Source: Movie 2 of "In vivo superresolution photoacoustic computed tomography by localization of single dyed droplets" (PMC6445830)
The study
The authors inject oil droplets carrying a light-absorbing dye into the blood of living, anaesthetised mice and test them as tracers for photoacoustic computed tomography, in which laser pulses make absorbers emit ultrasound that is turned into images.

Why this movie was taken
It shows the cortical layer of a live mouse brain (6- to 8-week-old female Swiss Webster; scalp opened, skull intact) imaged in the horizontal plane during a droplet session. Droplets (IR-780 iodide in clove and peanut oil, about 4 to 30 µm) were infused through a left carotid catheter towards the heart. Single grey panel; brightness is photoacoustic signal with 780 nm light, from haemoglobin in blood and from the dye. Conventional in-plane resolution about 150 µm. Imaging rate 20 Hz; printed clock 0 to 18950 ms, about 50 ms per frame. Scale bar 2 mm. Acquisition began about 10 s after the first injection; which part of the session this clip covers is not stated.

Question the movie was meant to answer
Can individual droplets be seen in the cortical vessels, and how do they behave there?

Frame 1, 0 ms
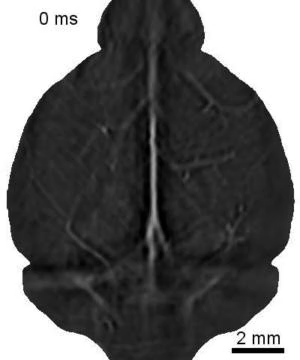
The cortex is carrying blood through its surface network, and at this moment haemoglobin alone could account for most of the signal. The superior sagittal sinus runs along the midline between the hemispheres and gives the strongest signal, as expected of a large, superficial vein. Fainter branches cross both hemispheres; those that angle toward the sinus are probably its tributary veins. Near the cerebellum the midline channel forks, and oblique vessels there probably belong to the transverse sinus system.

Blood normally reaches the cortex through pial arteries, enters penetrating arterioles and capillaries, and returns through veins to these sinuses. Droplets infused toward the heart should join the aortic stream and come back up the remaining neck arteries, so arteries should receive them first. Mouse brain capillaries are only about 4 to 6 µm wide, so the smallest droplets might squeeze through, while larger ones would be expected to lodge upstream. The experiment tests whether single droplets, far smaller than the 150 µm resolution, absorb enough to stand out, and whether they travel or stop.

A few compact bright spots already sit on or beside hemispheric branches. They could be droplets, or vessels bending or diving; one frame shows neither motion nor arrival, so later frames must decide.

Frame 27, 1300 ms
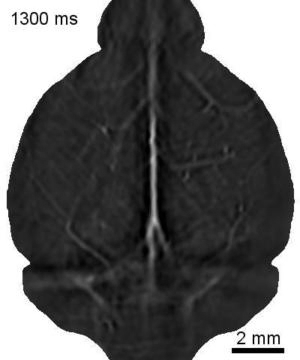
Droplets are probably already leaving the brain through its main vein as well as entering its cortex. The superior sagittal sinus and both limbs of its fork light up in compact spots in most frames from 50 ms on, for instance at the fork and in the left limb at 50 ms and at the fork at 350 ms, each usually for one or two frames. Blood moving several millimetres per second would carry a droplet past that quickly. A droplet in the sinus has probably come through capillaries or wider shunts, though an artery over the fork is not excluded.

In the right hemisphere, one droplet has probably entered a small pial vessel and slowed sharply. At the outer end of the mid-hemisphere branch a spot appears at 850 ms, moves about a third of a millimetre by 1000 ms (roughly 2 mm/s), then stays beside the branch, with a gap at 1200 to 1250 ms, to 1300 ms. It may be held in a narrow side branch, but separate droplets could give the same sequence.

Farther back, the brightest spot on the posterior lateral branch is gone by 50 ms and a second by 150 ms, as expected of droplets passing. Spots on the left hemisphere and just behind the mid-hemisphere branch do not move.

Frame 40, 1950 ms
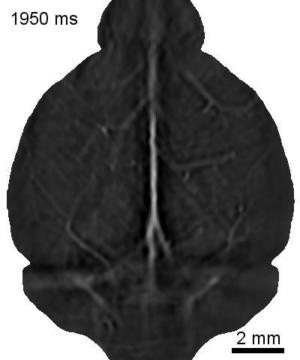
The droplet held beside the mid-hemisphere branch did not lodge: its spot blinks but is still there at 1350 and 1450 ms, and is gone from 1500 ms, leaving the branch smooth. A hold of about 0.45 s and then release fits, although droplets passing in turn would look similar. No clear spot continues along the branch, so the droplet may have sped up between frames or turned down a penetrating vessel out of the imaged layer.

The sagittal sinus is carrying droplets almost without pause. Every frame in this interval has at least one compact spot along it or its fork, and the brightest, just ahead of the fork at 1900 ms, is gone 50 ms later. Most are too brief to follow, so their direction is not shown.

Near the midline, a small spot appears in the left hemisphere beside the sinus at 1950 ms, possibly another droplet arriving in a vessel too thin to show by haemoglobin.

The left-hemisphere spot, the one behind the mid-hemisphere branch and one at the tip of the posterior lateral branch hold position, so each is either a lodged droplet or fixed anatomy.

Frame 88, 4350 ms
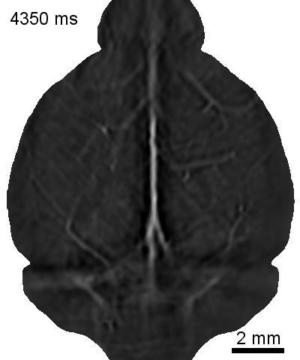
Droplets are probably streaming out through the sagittal sinus, with several in it at once. At 3250 and 3350 ms two or three compact spots sit along the sinus together, and at 3350 ms another lights the left limb of the fork. From 3400 to 3600 ms a spot steps backward along the rear half of the sinus, about 0.7 mm in 0.2 s or nearly 4 mm/s, the direction expected for drainage toward the transverse sinuses. Neighbouring spots lie so close that most cannot be linked between frames, so this one sequence may still mix droplets.

In the cortex, droplets cross briefly and leave no build-up. The spot beside the sinus at 1950 ms shifts about a quarter millimetre, lasts to about 2150 ms and is then gone. At 2750 ms compact spots appear in the frontal right hemisphere and the mid-left hemisphere; both are absent by 3150 ms. The posterior lateral branch lights at nearly one site at 2300 to 2400, 2600 and 3800 ms, as if successive droplets use it.

The three fixed spots have kept a steady signal for over four seconds. Vessel bends or diving points look the simpler explanation, though firmly lodged droplets would look the same.

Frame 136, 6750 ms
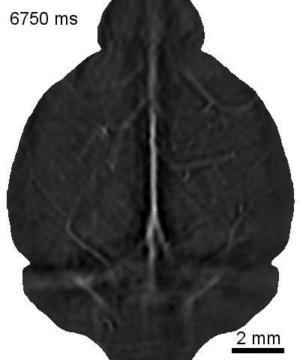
Droplets are probably being slowed in small cortical vessels. In the front of the left hemisphere, a spot travels inward toward the fixed left-hemisphere spot: about a third of a millimetre from 4750 to 4900 ms (roughly 2 mm/s), then, after a gap, it seems to creep the remaining half millimetre from 5300 to 6150 ms at about 0.5 mm/s. It lies on a branch that haemoglobin barely shows, and another spot reaches the same stretch from 6600 ms. One droplet slowing as its vessel narrows would fit; several in turn are also possible. In mice, red cells in superficial cortical capillaries move at a median 1.4 mm/s (PMC9191662), so these speeds suit small vessels.

In the right hemisphere, between the sagittal sinus and the mid-hemisphere branch, a faint spot appears at about 5100 ms and is still in place at 6100 ms, the longest hold so far. It flashes strongly at 6150 ms, perhaps a second droplet, then weakens. A spot also lights between the fork and the posterior lateral branch at 6350 ms.

The sinus goes quiet from 4600 to 5300 ms except for spots at 4900 ms, then resumes, as expected of droplets arriving in bouts. The three fixed spots keep their positions.

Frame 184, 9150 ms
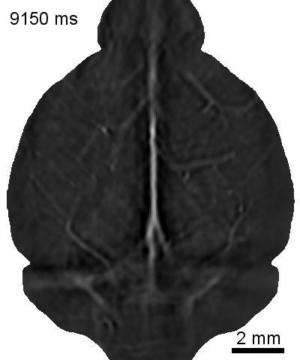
Droplets probably keep crossing the venous outflow. Spots near the rear of the sagittal sinus lie progressively farther back from 6700 to 6800 ms, about 1 mm in 0.1 s or 10 mm/s if one droplet, and at 7150 ms the left limb of the fork carries a compact spot, gone by 7200 ms. With droplets this frequent, most spots cannot be paired. Those in the sinus have probably squeezed through capillaries or taken wider shunts, though an artery over the fork is not excluded.

In the left hemisphere, droplets converge on the fixed spot: signal beside it brightens at 6950 to 7100 ms, then falls back to its usual level, so whatever stands there lets droplets past. The site between the sinus and the mid-hemisphere branch flashes again at 7400 to 7450 ms, which favours a vessel used repeatedly. A mid-left spot holds for about 0.2 s from 7550 ms.

About 1 mm to the left of the fork, a short oblique vessel that haemoglobin does not show starts to light up at 8600 ms and does so again at 8800 to 8900 and 9050 to 9100 ms. Droplets may be entering it in turn, or one may be moving back and forth or in depth. No lasting lodging is evident.

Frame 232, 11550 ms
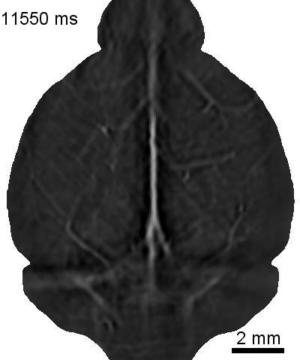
Droplets are probably being held in, then carried along, a small oblique vessel about 1 mm left of the sinus fork. From 9200 to 9700 ms its signal flashes repeatedly over a short stretch, among the brightest seen outside the sinus. It then shifts outward, away from the midline, about 0.8 mm by 10400 ms, and at 10200 ms dye lights most of that length at once, tracing the vessel. The average is about 1.2 mm/s. The movement is away from the sinus, so this is not a simple tributary of it; a small artery, or a vein draining sideways, would fit. A train of droplets with changing brightness could look similar.

In the right hemisphere, a spot stays between the frontal branch and the mid-hemisphere branch from 10300 to 10500 ms, another nearer the midline from 10700 to 10850 ms, and one at the site beside the mid-hemisphere branch at 11150 and 11450 ms. Nothing bridges them, and the last site has flashed before, so separate droplets are at least as likely as one drifting toward the sinus.

The sinus and its limbs keep flashing, for instance the left limb at 9950 ms for one frame, as expected of droplets in fast outflow. The three fixed spots persist.

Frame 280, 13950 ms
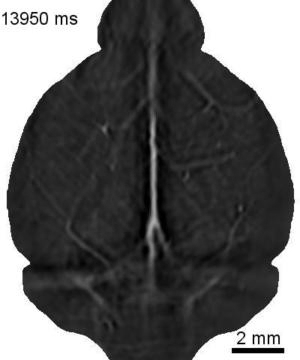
Droplets continue to cross the venous outflow one after another. Compact spots light the sagittal sinus or its fork in about four frames out of five, for example just ahead of the fork at 12350 ms and in both limbs between 12450 and 12600 ms, and nearly all are gone within 50 to 100 ms. Such repetition favours droplets carried in fast blood over random flicker, though the direction of most is not shown and an artery over the fork is still possible.

In the right hemisphere, one droplet has probably moved inward in front of the mid-hemisphere branch and then stopped: a spot shifts about 0.4 mm from 13700 to 13850 ms, roughly 2 to 3 mm/s, then stays at nearly one place to 14000 ms. A faint spot between the fork and the posterior lateral branch lasts from 13500 to 13700 ms, in a region where spots have appeared before, so a faint vessel there may carry successive droplets.

In the left hemisphere, the fixed spot brightens for about 0.2 s from 13800 ms and returns to its usual level, so droplets probably pass through it. The oblique vessel left of the fork now flashes only weakly. No new lodging is evident.

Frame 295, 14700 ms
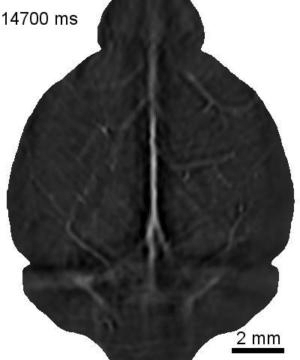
A droplet has probably travelled along the outer left posterior branch toward its junction with the medial branch, a directed path along a vessel that haemoglobin also shows. A compact spot lights the vessel's outer end at 14300 ms. By 14450 ms that end has faded and a beaded stretch lies 1 to 1.5 mm closer to the junction; from 14500 ms faint spots remain just short of it. One droplet would have covered this at roughly 7 to 13 mm/s, then slowed, but several droplets in train would also explain the beads.

Two thin limbs join a stronger stem running back toward the transverse sinus, which suggests converging veins, though the speed would also suit a small artery. Nothing is seen entering the stem.

A new mark on the medial limb at 14700 ms may be another droplet. One beside the sinus fork at 14550 to 14600 ms is gone 100 ms later. The sagittal sinus is quiet from 14100 to 14350 ms, then carries brief spots again, including one in the left limb of the fork at 14550 ms. The three fixed spots persist.

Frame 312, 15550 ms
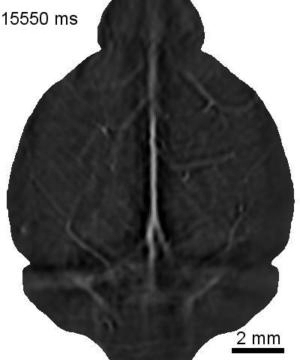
A droplet has probably slowed or stopped in a small vessel at the outer posterior edge of the left hemisphere, where haemoglobin alone shows no branch. A compact spot is there from 14900 to 15050 ms, fades and is missing at 15150 ms, then stays at nearly the same place, slightly farther forward, from 15200 to 15550 ms. Most droplets in moving blood have been leaving their sites within a few hundred milliseconds, so this one may have met a vessel about its own width. Earlier holds ended in release, so some 0.6 s does not make this a blockage. The gap at 15150 ms could mean two droplets in turn, or one moving slightly in depth.

The new mark on the left medial limb is gone by 14850 ms, leaving smooth vessel, which supports a passing droplet rather than fixed anatomy. Nothing distinct enters the posterior stem, so its flow direction stays open.

The sagittal sinus keeps carrying droplets: at 14900 ms four or five spots lie along it and its fork at once, and a different set has replaced them 50 ms later. The three fixed spots persist.

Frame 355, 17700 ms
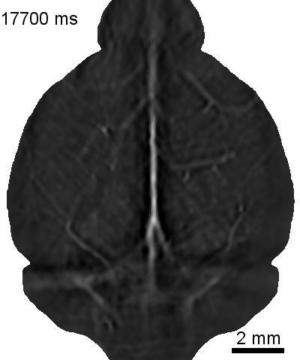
The droplet held at the outer posterior edge of the left hemisphere has left: its spot is last clear at 15600 ms and stays absent, so it was delayed for roughly 0.7 s rather than lodged. As with the earlier holds, blood pressure probably pushed a deformable oil droplet through or past a tight point, though it could also have left the imaged layer.

Beside the sagittal sinus in the right hemisphere, a small vessel is probably holding another. A spot appears there at about 15750 ms, and returns at 15950 to 16000, 16250 to 16300 and 16650 ms, each time only slightly farther from the sinus, about a quarter millimetre in all. One droplet creeping at about 0.3 mm/s and fading in and out would fit, as would several using one vessel.

The sinus still flashes in most frames. Near its front end a spot shifts forward about 0.4 mm from 15700 to 15850 ms, near 2.5 mm/s; in mice the front of this sinus opens into the rostral rhinal veins (PMC10944460), so forward drainage there is possible. At 17650 to 17700 ms the fork brightens strongly, and a compact spot appears between the fork and the posterior lateral branch from 17600 ms. The fixed spots persist, without build-up elsewhere.

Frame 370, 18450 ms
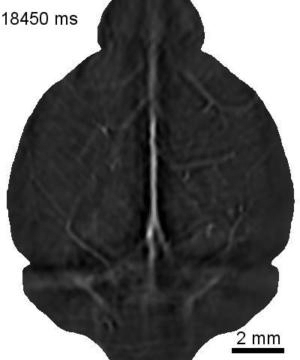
Droplets have probably been carried out of the sagittal sinus along both limbs of its fork, among the better evidence for backward venous outflow. The spot at the fork at 17650 and 17700 ms is followed by one at the head of the left limb at 17750 ms, about midway along it at 17800 ms, and farther back at 17950 and 18000 ms, roughly 1.1 mm in all or 3 mm/s. A second spot sits in the right limb at 17800 ms and about 0.6 mm farther back at 17900 ms, near 6 mm/s. Both limbs are clear by 18050 ms. Another spot lies in the left limb at 17900 ms, so droplets follow closely and the links are likely rather than certain. The left limb lights strongly again at 18450 ms.

Between the fork and the posterior lateral branch, a small vessel probably holds and receives droplets in turn. The bright spot there since 17600 ms is last seen at 17850 ms, a spot returns at nearly the same site at 18150 to 18200 ms, and again at 18450 ms. A site that fills and empties like this is more likely a vessel in use than a blockage. The three fixed spots persist.

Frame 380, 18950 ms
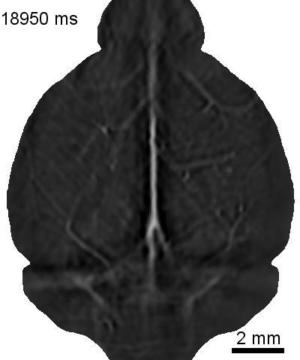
Droplets keep clearing from the cortex and crossing the venous outflow to the end. The spot in the left limb of the sinus fork at 18450 ms is gone by 18500 ms, as expected in fast outflow, and new ones light the rear of the sinus at 18850 and 18900 ms and the fork at 18950 ms. The spot between the fork and the posterior lateral branch also disappears by 18500 ms, so its return was another brief visit, not lodging.

Another droplet is probably drifting backward through a small vessel medial to the posterior lateral tip. Its spot at 18700 ms lies about 0.15 mm farther back by 18850 ms and 0.2 mm on at 18950 ms, roughly 1 to 2 mm/s, though it is missing in between and separate droplets could mimic this. A spot behind the outer mid-hemisphere branch at 18950 ms is unconfirmed.

The three fixed spots keep the same steady signal at the end as at the start, most simply as anatomy; two brightened at times and returned, so droplets probably pass them. Droplet-like signals came, sometimes paused for up to a second or more, and left without visible build-up. Whether each cortical one left by veins or dived deeper often stays unresolved.

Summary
Cortical blood normally runs from pial arteries through penetrating arterioles and capillaries to veins and the sagittal sinus. Haemoglobin shows this network, unchanged from 0 to 18950 ms. Against it, compact spots, probably single dyed droplets, appear and vanish throughout. They are most frequent in the sagittal sinus and its fork, where about three frames in four show at least one, usually gone within 50 to 100 ms; a few step backward at about 3 to 10 mm/s (3400 to 3600, 6700 to 6800 and 17650 to 18000 ms). In the cortex they are slower. One pauses beside the right mid-hemisphere branch (1000 to 1450 ms), another creeps inward in the front left hemisphere (4750 to 6150 ms), and one is held for at least a second between the sinus and the mid-hemisphere branch (5100 to 6100 ms). A vessel left of the fork, invisible by haemoglobin, flashes from 8600 ms, and its signal moves outward at about 1.2 mm/s (9700 to 10400 ms). One probable droplet follows the left posterior branch at 7 to 13 mm/s (14300 to 14500 ms), and one is held at the left posterior edge (14900 to 15600 ms). No build-up is visible.

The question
Largely yes. Single droplets can probably be seen as compact spots above haemoglobin, most clearly left of the fork (9050 to 10300 ms), between the sinus and the mid-hemisphere branch (6150 and 7400 ms), between the fork and the right posterior lateral branch (17600 to 17850 ms) and along the sinus. The changes are almost all brightenings without matching dimmings, as expected of added absorber and not of noise. They move, often pause, and leave. The movie cannot prove that each spot is one droplet: spots are blurred to about 150 µm, crowding breaks most paths, and no pre-injection frames are shown. Passage through the venous outflow is well supported by spots along the whole sinus and both fork limbs, and the study's accumulated droplet map fills a matching sinus and the transverse sinus; flow direction is shown only in a few short sequences. The three fixed spots are most simply anatomy.

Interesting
Fast veins, slow cortex. Sinus spots last one or two frames, while cortical ones often hold for 0.2 to 1 s. Droplets probably wait at narrow points and are then swept out. In mice, rigid 4 µm spheres can obstruct brain capillaries for hours (PMC9204343), so quick release may depend on oil deforming, or on wider routes. I am fairly sure of the holds, unsure of the mechanism. Two-photon imaging of size-sorted droplets in labelled vessels would test it.

Droplets in the sinus. So many, some probably wider than a capillary, suggests that many cross the microcirculation, or use shunts or recirculate. Confidence is moderate. Sizing droplets in jugular blood would show which get through, and oxygen mapping would exclude an overlying artery at the fork.

Recurrent sites without visible vessels. Spots return left of the fork, between the sinus and the mid-hemisphere branch (6150, 7400, 11150 ms), and between the fork and the right posterior lateral branch, so faint vessels probably carry droplets in turn. Confidence is moderate. Accumulating positions over longer recordings, against a pre-injection control, would trace them; the accumulated map already shows vessels at or near several of these sites.

